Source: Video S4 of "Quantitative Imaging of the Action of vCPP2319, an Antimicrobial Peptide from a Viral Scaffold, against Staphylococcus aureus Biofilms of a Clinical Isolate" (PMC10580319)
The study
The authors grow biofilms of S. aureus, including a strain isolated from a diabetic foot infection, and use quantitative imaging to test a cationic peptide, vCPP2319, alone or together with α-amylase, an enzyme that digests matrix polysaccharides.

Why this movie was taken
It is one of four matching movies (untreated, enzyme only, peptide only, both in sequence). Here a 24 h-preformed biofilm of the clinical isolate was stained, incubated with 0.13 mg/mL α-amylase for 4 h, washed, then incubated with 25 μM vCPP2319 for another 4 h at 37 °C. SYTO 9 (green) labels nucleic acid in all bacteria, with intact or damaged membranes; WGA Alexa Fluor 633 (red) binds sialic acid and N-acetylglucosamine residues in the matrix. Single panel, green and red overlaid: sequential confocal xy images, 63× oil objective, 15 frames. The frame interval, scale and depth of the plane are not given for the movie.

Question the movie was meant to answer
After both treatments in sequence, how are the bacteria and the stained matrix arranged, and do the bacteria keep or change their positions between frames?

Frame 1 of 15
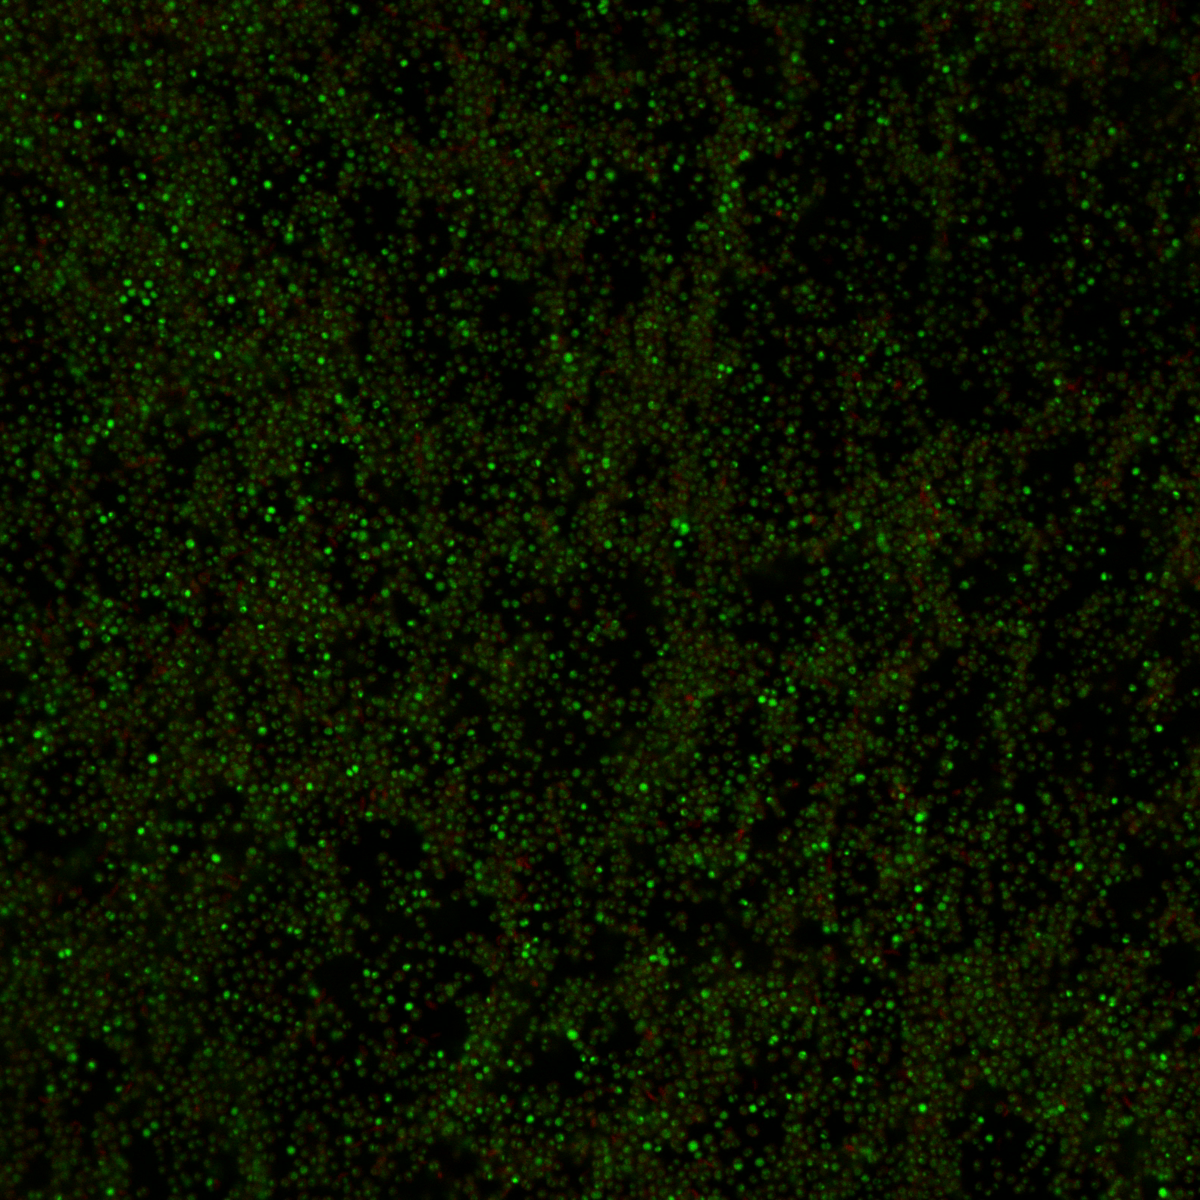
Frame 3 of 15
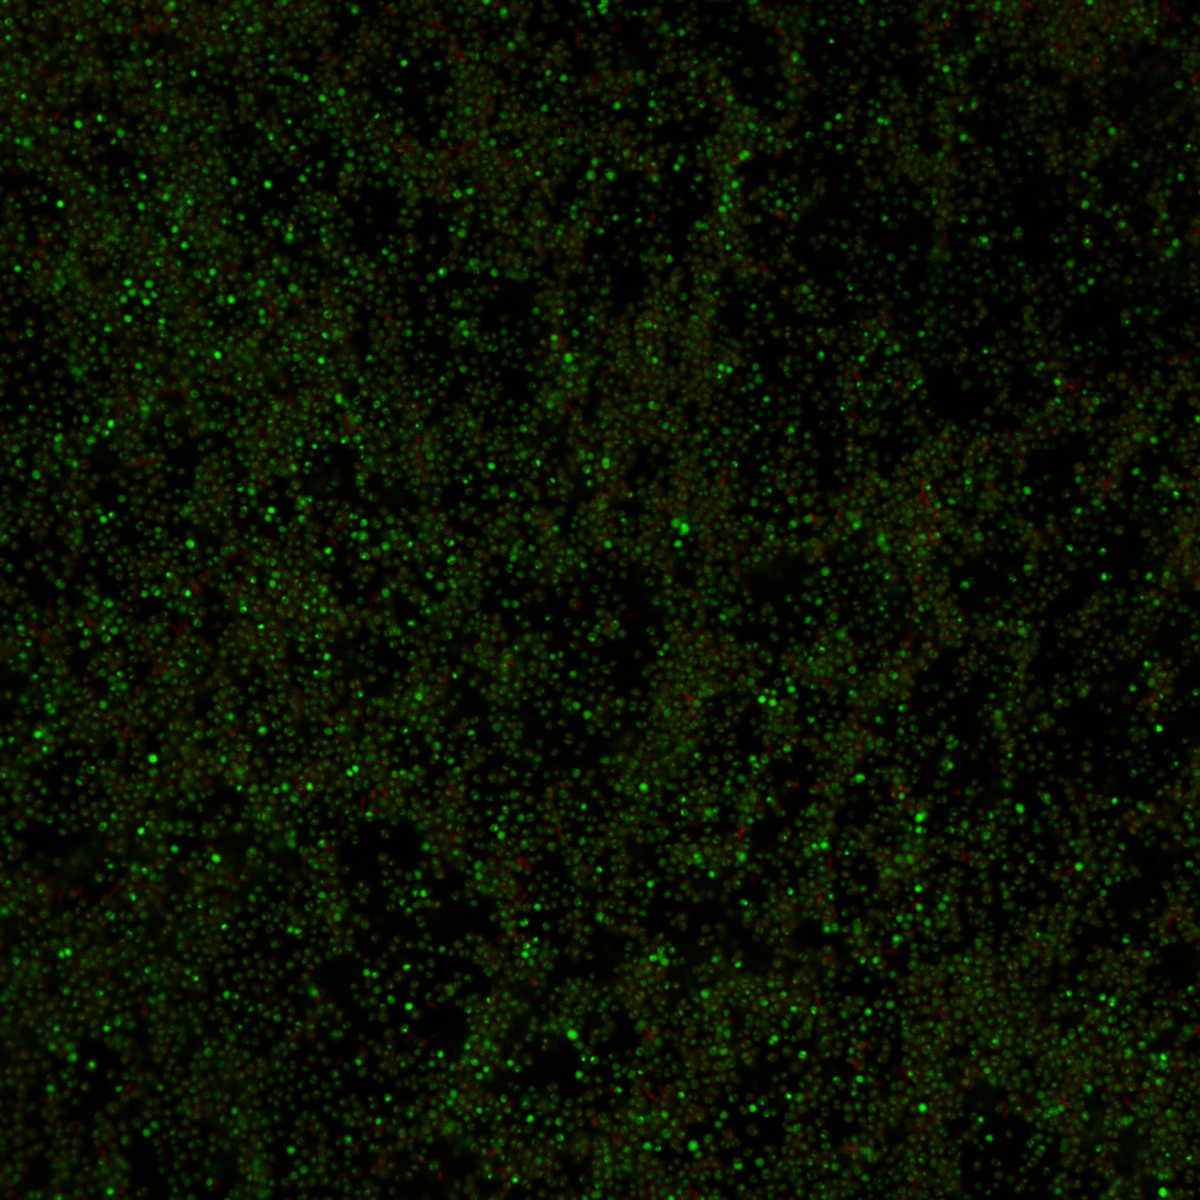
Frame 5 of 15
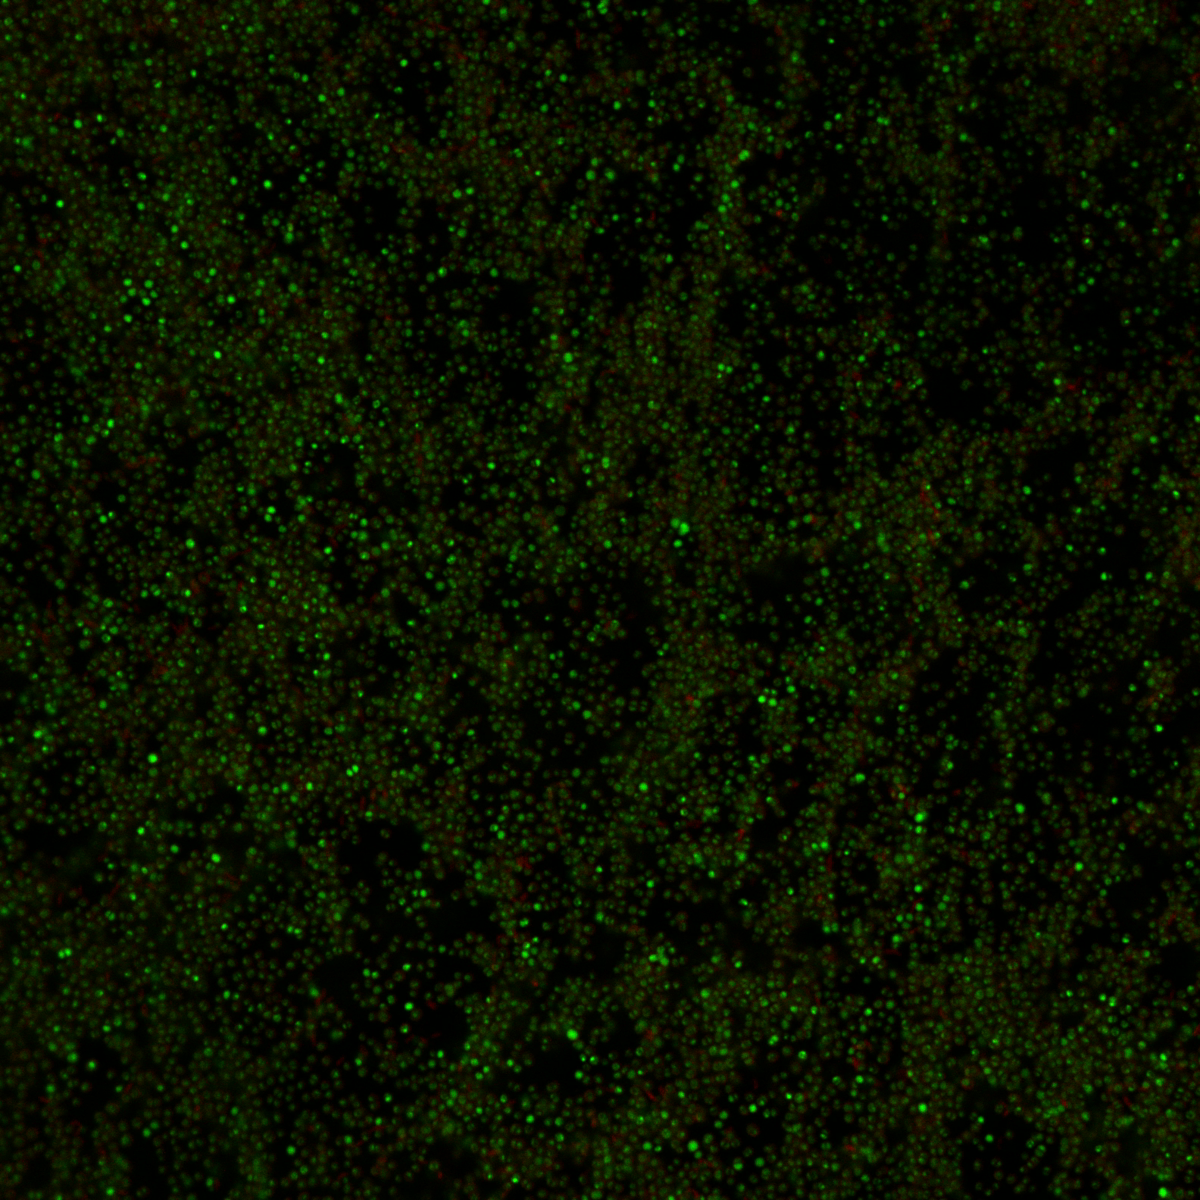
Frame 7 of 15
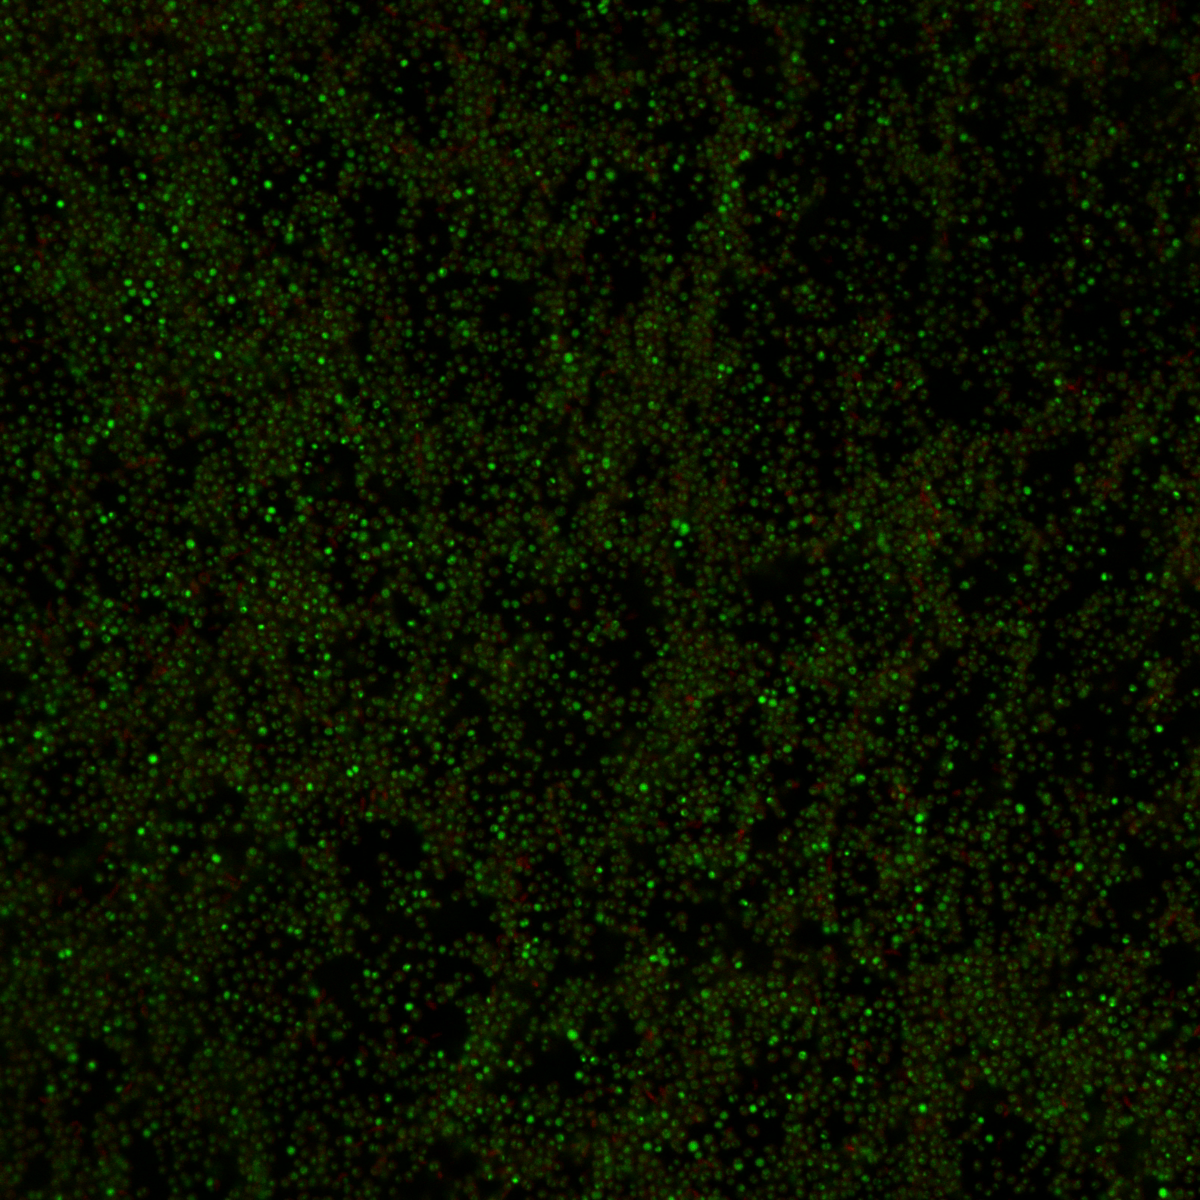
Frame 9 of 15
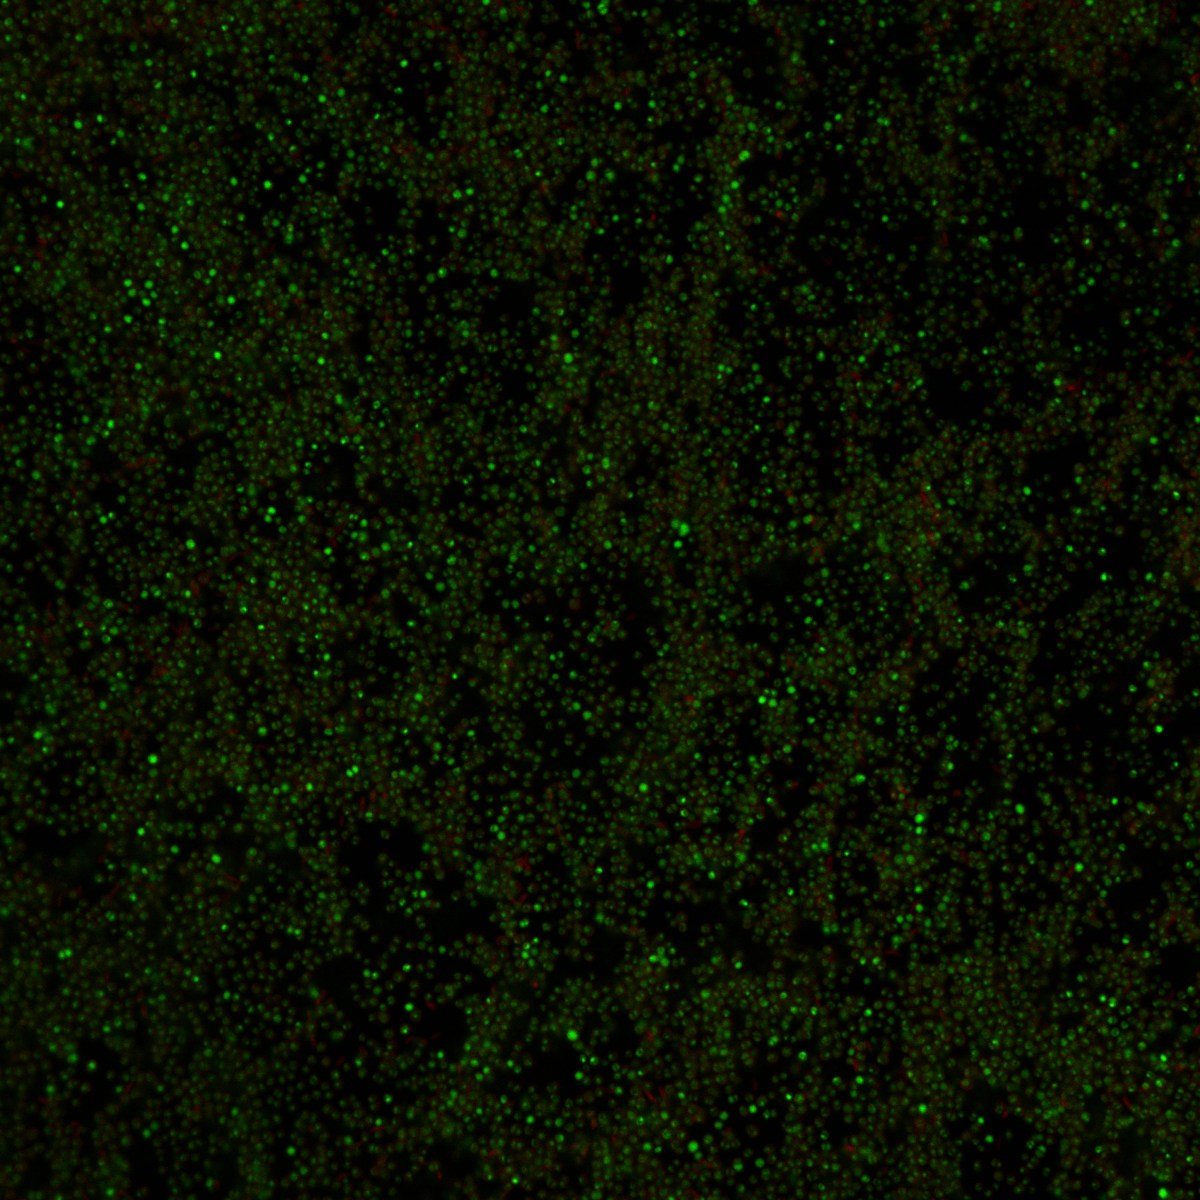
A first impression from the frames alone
Cocci stay locked in place after amylase plus peptide, although the matching amylase-only movie is mobile. Frames: sparse and crowded cocci keep the same neighbours throughout, and the notes found about 98% of bright cocci again at their places. The notes also report that in the enzyme-only movie positions are kept no better than chance. That movie is not shown here, and its assignment rests on file order. Inference: if intervals and planes match, the second step removed loose cells or the cationic peptide bridged anionic walls, teichoic acids or extracellular DNA and re-stiffened a loosened biofilm. Peptide-driven re-immobilisation would be an unusual side effect, because it could hinder clearance of killed cells.

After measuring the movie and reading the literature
Bacteria stay fixed after enzyme then peptide
In one filmed field, Staphylococcus cells stayed fixed in a biofilm given a sugar-digesting enzyme and then a positively charged peptide, while cells in one enzyme-only field moved freely; the paper already proposes that the peptide re-compacts the loosened biofilm, and the films do not prove it.

It is not shown that the peptide stopped moving cells: no movie follows one field before and after peptide, and each condition has a single field. What is seen is a contrast between movies.

In Video S4, after amylase and then vCPP2319, 3,020 of 3,166 cells are found again in at least 10 of 15 frames; 77% are matched in every frame. Isolated cocci in sparse areas are as still as crowded ones, about 0.2 px from first to last frame for matched cells. A small shift near frames 14-15 lowers image correlation, but neighbours are kept. The observation is confirmed, with 98% somewhat too high.

Stillness is the ordinary state: 3,511 of 3,852 cells persist untreated (S1) and 2,392 of 2,588 with peptide only (S3). The exception is amylase only (S2), 0 of 1,561, although the test recovers 94 of 100 injected pinned cells. There is no common drift, and brightness and focus stay flat, so these are cells changing places rather than a z-series.

Peptide-driven re-arrest is my leading explanation, at about 40%. Methods give single-treatment controls the same washes and total time, so S2 should already be the mock second step the reader asked for. Lower height and higher WGA signal than after amylase alone (Fig 5B,C) fit compaction. Spot counts are higher in S4 than S2 at thresholds 3-20, which speaks against simple loss of cells, but reverse at threshold 40, where the dimmer S4 has fewer. S4's red signal is near peptide-only, a difference the paper finds not significant, so amylase action in that well is not independent evidence. Collapse onto the glass, a different depth and well variation remain open. S3 looks like its Fig 5A panel, stated as z = 2 µm; S4 could not be matched. DNA, wall polymers or cells as the peptide's partner is untested.

The paper already has the idea. It reports motion in S2 and not S3, partly restored compactness after peptide, probable cross-bridging of nucleic acids, and loss of synergy. It does not state or plot that S4 cells are fixed (Figs 4 and 5; supplement). Nearest outside work: artificial staphylococcal biofilms with chitosan switch between diffusing and arrested cells with pH (PMC4536489); polymyxin B does the opposite in E. coli biofilm (PMC7864955).

What is left is a quantitative footnote: a count that fits the authors' compaction idea. One field followed through amylase, then buffer, peptide or peptide with DNase, would decide it.

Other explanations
1. Detachment or collapse (about 25%): peptide plus wash removes the loose layer and the rest sits at the glass. For: lowest height of the four conditions. Against: no pinned cell among 1,561 at the S2 plane, and more spots in S4 at most thresholds, so settling or another plane is also needed. Not tested: cells in the wash.
2. Different depth of the S2 and S4 movies (about 18%). For: video depth is not stated, and the S4 movie is not clearly the field shown in Fig 5A. Against: figure planes are z = 2 µm, and the S3 movie shows the same pattern of dark gaps as its Fig 5A panel by eye, so at least that movie is probably at z = 2 µm. Flat S2 brightness argues against S2 being a z-series.
3. Well-to-well variation (about 16%): weak amylase action in the S4 well or an unusually detached S2 well. For: one field each, S4 red near S3. Against: three independent experiments for WGA and height in the paper, but none for motion.
4. Unequal frame interval (about 1%): S2 spots lose identity within one interval, matched S4 spots move about 0.2 px in 14. For free diffusion the intervals would have to differ thousands-fold (inference).
5. Repeated frames or swapped files: not supported. Consecutive correlations are 0.96-0.99; the text calls S2 mobile and S3 not, and the appearance of each movie matches its Fig 5A row.

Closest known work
Nearest: PMC10580319 (source, opened). Same: peptide re-compaction after amylase, proposed cross-bridging, mobility in S2 and not S3 in words. Left as new: only the counted stillness of S4 (3,020 of 3,166) beside S2 (0 of 1,561).
PMC4536489 (passages opened). Same: cocci in staphylococcal constructs with the polycation chitosan switch between diffusing and arrested, read from cell motion. Differs: artificial biofilm, pH-driven, no enzyme or antimicrobial peptide.
PMC7864955 (passages opened). Opposite direction: polymyxin B raises diffusion and compliance in sensitive E. coli biofilms; beads, not cells.
PMC10592981 (passages opened). Amylase and other enzymes disperse S. aureus biofilm; no cell motion in the passages read.
Not opened, search openings only: PMC5736615 (thanatin agglutinates bacteria), PMC6047304 (Eap aggregates DNA).

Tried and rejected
Tests needed and run: persistence with injected positive control, chance control, common drift or flow, z-series check, isolated against crowded cells; density at fixed thresholds, which holds at 3-20 and reverses at 40; match of movies to Fig 5A to fix depth, which looks right for S3 but is not settled for S4.
Needed and not possible: same field before and after peptide, replicate fields, known frame interval and depth, DNase or neutral polymer control, shear, cells in the wash. No diffusion coefficient for S2, because cells lose identity within one interval.
Rejected: repeated frames, file swap, unequal interval, simple loss of loose cells as sole cause. Searches found no other report of peptide re-arresting enzyme-loosened biofilm; they cover open titles and abstracts only.

